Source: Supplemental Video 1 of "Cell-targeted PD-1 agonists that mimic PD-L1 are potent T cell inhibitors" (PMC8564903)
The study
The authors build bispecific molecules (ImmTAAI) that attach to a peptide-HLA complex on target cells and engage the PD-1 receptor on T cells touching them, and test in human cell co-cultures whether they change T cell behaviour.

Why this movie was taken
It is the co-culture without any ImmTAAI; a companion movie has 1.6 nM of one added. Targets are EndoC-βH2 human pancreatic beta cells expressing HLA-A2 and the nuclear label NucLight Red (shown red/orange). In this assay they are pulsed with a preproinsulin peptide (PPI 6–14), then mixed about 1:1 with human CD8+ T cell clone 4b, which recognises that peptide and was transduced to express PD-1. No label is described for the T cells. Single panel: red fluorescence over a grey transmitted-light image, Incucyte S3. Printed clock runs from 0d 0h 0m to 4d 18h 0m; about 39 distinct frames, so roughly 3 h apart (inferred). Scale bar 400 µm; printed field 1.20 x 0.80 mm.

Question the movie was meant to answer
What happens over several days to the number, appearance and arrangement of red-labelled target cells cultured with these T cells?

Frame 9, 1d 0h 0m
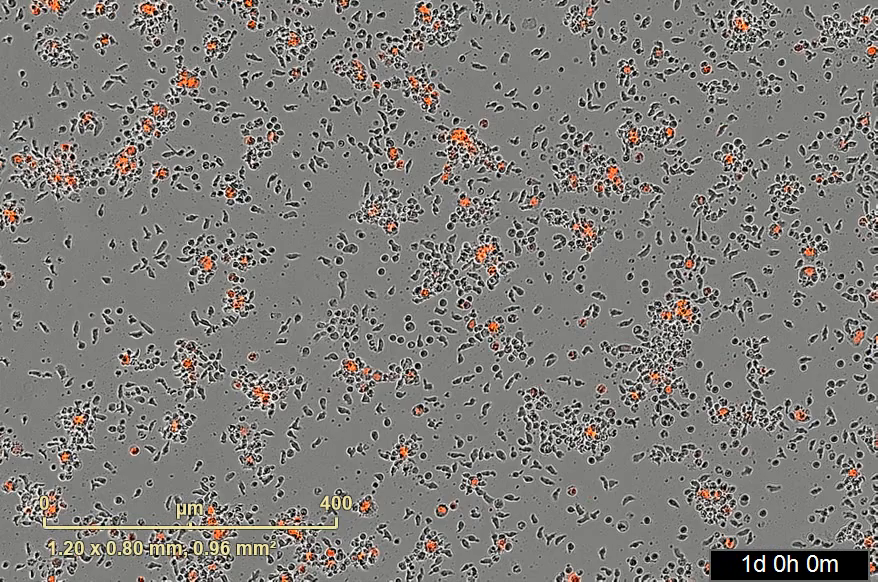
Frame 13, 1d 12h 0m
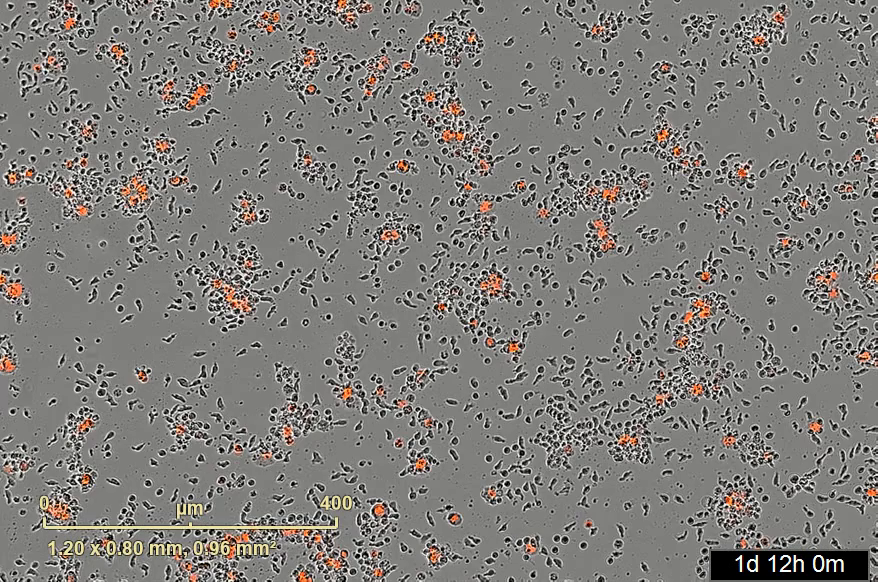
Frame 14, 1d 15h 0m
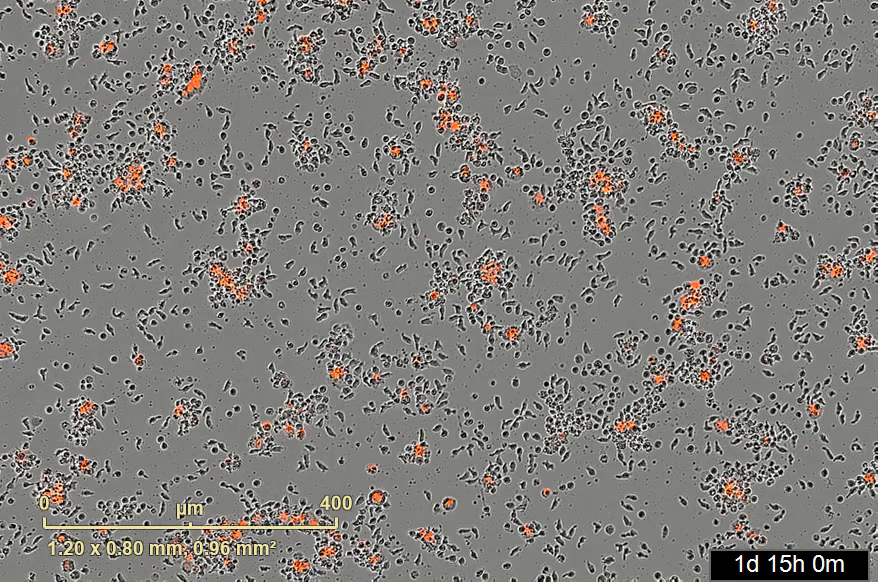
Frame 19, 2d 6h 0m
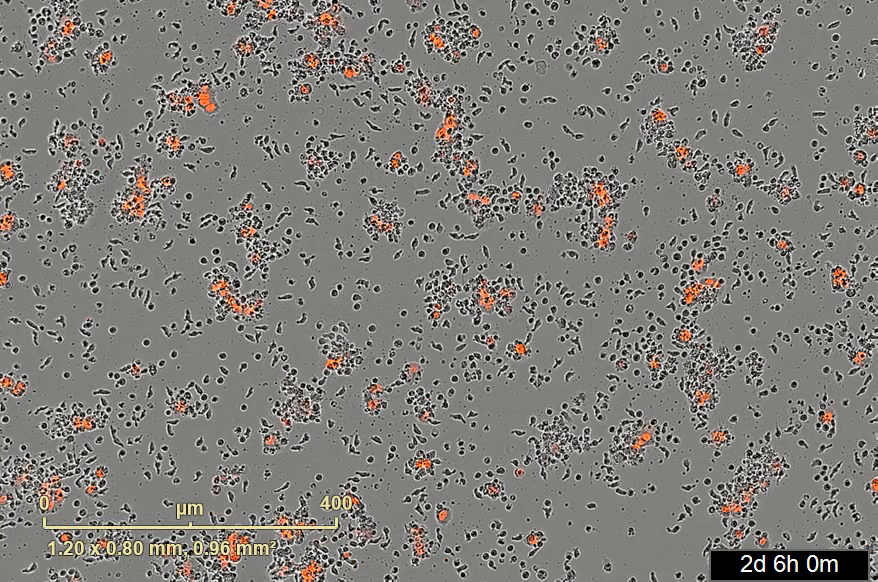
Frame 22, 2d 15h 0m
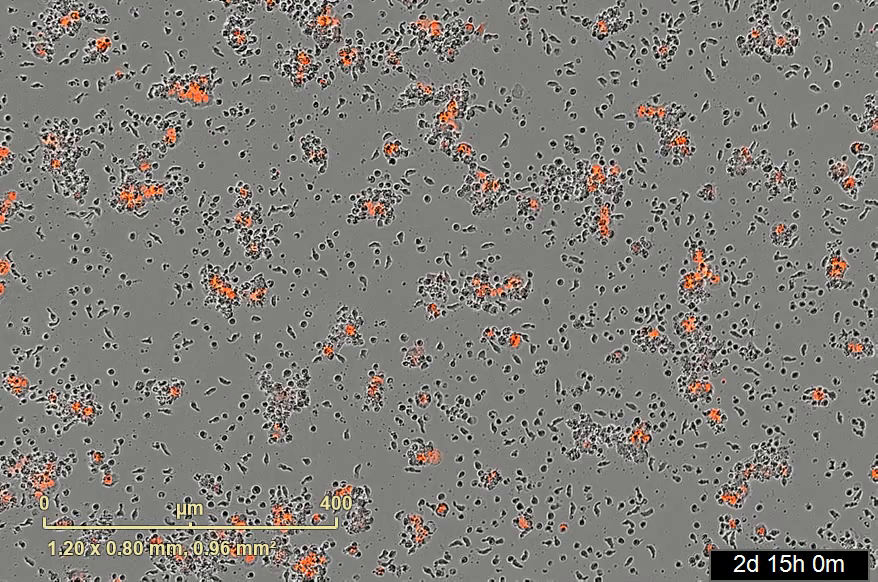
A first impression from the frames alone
Beta cells recover beside antigen-specific T cells without any added PD-1 engager, mostly by larger labelled area per spot. Seen and recorded: NucLight-positive area falls to about 31% of its start by 1d 0h, then roughly doubles to about two thirds by 4d 18h. Separable spots go from about 460 to about 140, then only to about 180. Area per spot is therefore about the same at 0 h and 1d 0h, but about 1.7 times higher at the end. Inference: the early loss looks like loss of spots more than shrinkage. Much of the recovery is nuclei flattening, spreading or packing together, with a smaller rise in number. Merged nuclei are undercounted, so this split is provisional. Recovery is not the expected outcome for an unrestrained killing control.

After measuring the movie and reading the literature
Beta cells partly regrow after T cell attack
Without the drug, killer T cells remove most labelled beta cells in the one imaged field within a day, then labelled area partly returns in clumps; the paper's own supplementary growth curves already show this dip and partial rebound.

Human beta cells meeting antigen-specific T cells in this movie do lose ground and then partly regain it. Labelled area falls to 31% of its start by one day and returns to 61% by 4d 18h, with the same shape at three thresholds. Three counters find about 420-465 objects at the start, 118-138 at one day and 141-188 at the end. The reader's numbers stand for this one field. The recovery is patchy: area rises in 22 of 31 tiles and regains its start in 4.

The second half of the claim, that recovery is mostly larger area per spot, is true of segmented spots but not established for nuclei. Median piece area rises 1.6x against a count rise of 1.15-1.47x, and one simple count is nearly flat. However, large late objects often hold several nuclei. Counting by eye in three tiles over named clumps gave about 46 nuclei at one day and 61 at the end, with area per nucleus up only about 1.1x. That count was unblinded and the tiles were not random; the compact ball alone suggests more enlargement. The split stays unresolved, with clump merging the main reason that spots look larger.

Recovery was called unexpected for a killing control. The paper already plots it. In Supplementary Figure S6A, clone 4b without drug lowers the count to about 0.65 at 24-27 h, then it climbs to about 0.85-0.9 by 63 h, while target cells alone rise steadily to about 1.9. The early loss therefore depends on T cells. The rise is compatible with ordinary growth: published doubling for Fucci lines of this cell is about five days, and the area rise here equals a doubling in about four (inference). Figure 7 and Table 5 reduce the curves to summary values, hiding the rebound. The companion drug movie shows a shallower dip and regrowth in 31 of 31 tiles.

Why killing wanes is untested, and division was not seen. Free unlabelled cells, mostly T cells, fall from 1,011 at one day to 337, but still number 984 at two days, after the rise has begun, so their loss is not the trigger. Natural PD-L1 is unlikely, because PD-L1-expressing targets with blocking antibody rebound similarly. Peptide loss, resistant survivors and exhaustion remain open.

Against a simple reading, this field falls deeper (to about 0.3 by count) than the plotted average, and part of the first 3 h loss may be rounding or settling. The finding is real, ordinary and already in the supplement.

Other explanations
1) Recovery mostly by larger nuclei (the reader's split): about 20%. For: automatic piece area 1.6x exceeds count 1.15-1.47x; flat nuclei are visible late. Against: hand count in 3 tiles gives about 1.3x number and 1.1x area per nucleus; large late objects are often merged; isolated objects in the drug movie do not enlarge (149 to 127 um2). The field-wide split stays unresolved: in the compact ball alone about 13-14 nuclei in 2,083 um2 gives about 155 um2 each, which favours some enlargement. 
2) Unrelated to T cells, or display: about 2%. Against: no dip in target-only wells; red-minus-blue in mid-grey labelled pixels is stable (80, 86, 87). Part of the first 3 h loss may still be rounding, focus or settling (median spot 70 to 56 px). 
3) Natural PD-L1 on beta cells permits recovery: about 3%. Against: PD-L1-expressing targets with anti-PD-L1 rebound almost identically to BH2 + 4b; PD-L2 or incomplete blockade is not excluded. 
4) Peptide loss, resistant survivors, T cell exhaustion or spent medium: not rivals but untested reasons killing might wane. 
5) Coalescence or migration: neighbouring clusters join into the compact ball; explains local growth and the lower spot number, not the field-wide area rise.

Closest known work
Nearest: PMC8564903, the source (opened): same cells, clone and assay, dip and partial rebound in S6A. Left as extra here: 63-114 h, patchiness in 22 of 31 tiles, clumping, and the area-versus-count comparison. 
PMC13041756 (Sci Adv 2026, opened as passages; its Figure 4C not seen): same clone 4b and EndoC-βH2 red cells at 1:1, growth curves without molecule, imaging to 72 h; whether its untreated curve rebounds is unknown to me. 
PMC4178124 (opened as passages): EndoC-βH2 Fucci lines double in about 5 days; no T cells. 
PMC4670455 (opened as passages): preproinsulin-specific T cells lyse HLA-A2 EndoC-βH1 overnight (34%); endpoint release, no later regrowth.

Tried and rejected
Repeated frames: only the last. Threshold artefact: same fall and rise at three thresholds. Overlay clipping by dark or bright T cells: present, but result held after down-weighting clipped pixels. Isolated-object area as nuclear size: rejected, late objects often multinuclear. My first estimate of 1.5x number and 1.3x nuclear size, from one ball: replaced by the 3-tile hand count, which also showed that undercounting occurs at 24 h, not only late. Uniform field-wide recovery: rejected, 22 of 31 tiles. T cell loss as trigger: rejected, the rise starts first. Five literature searches gave no closer published time course than the source and its 2026 follow-up.

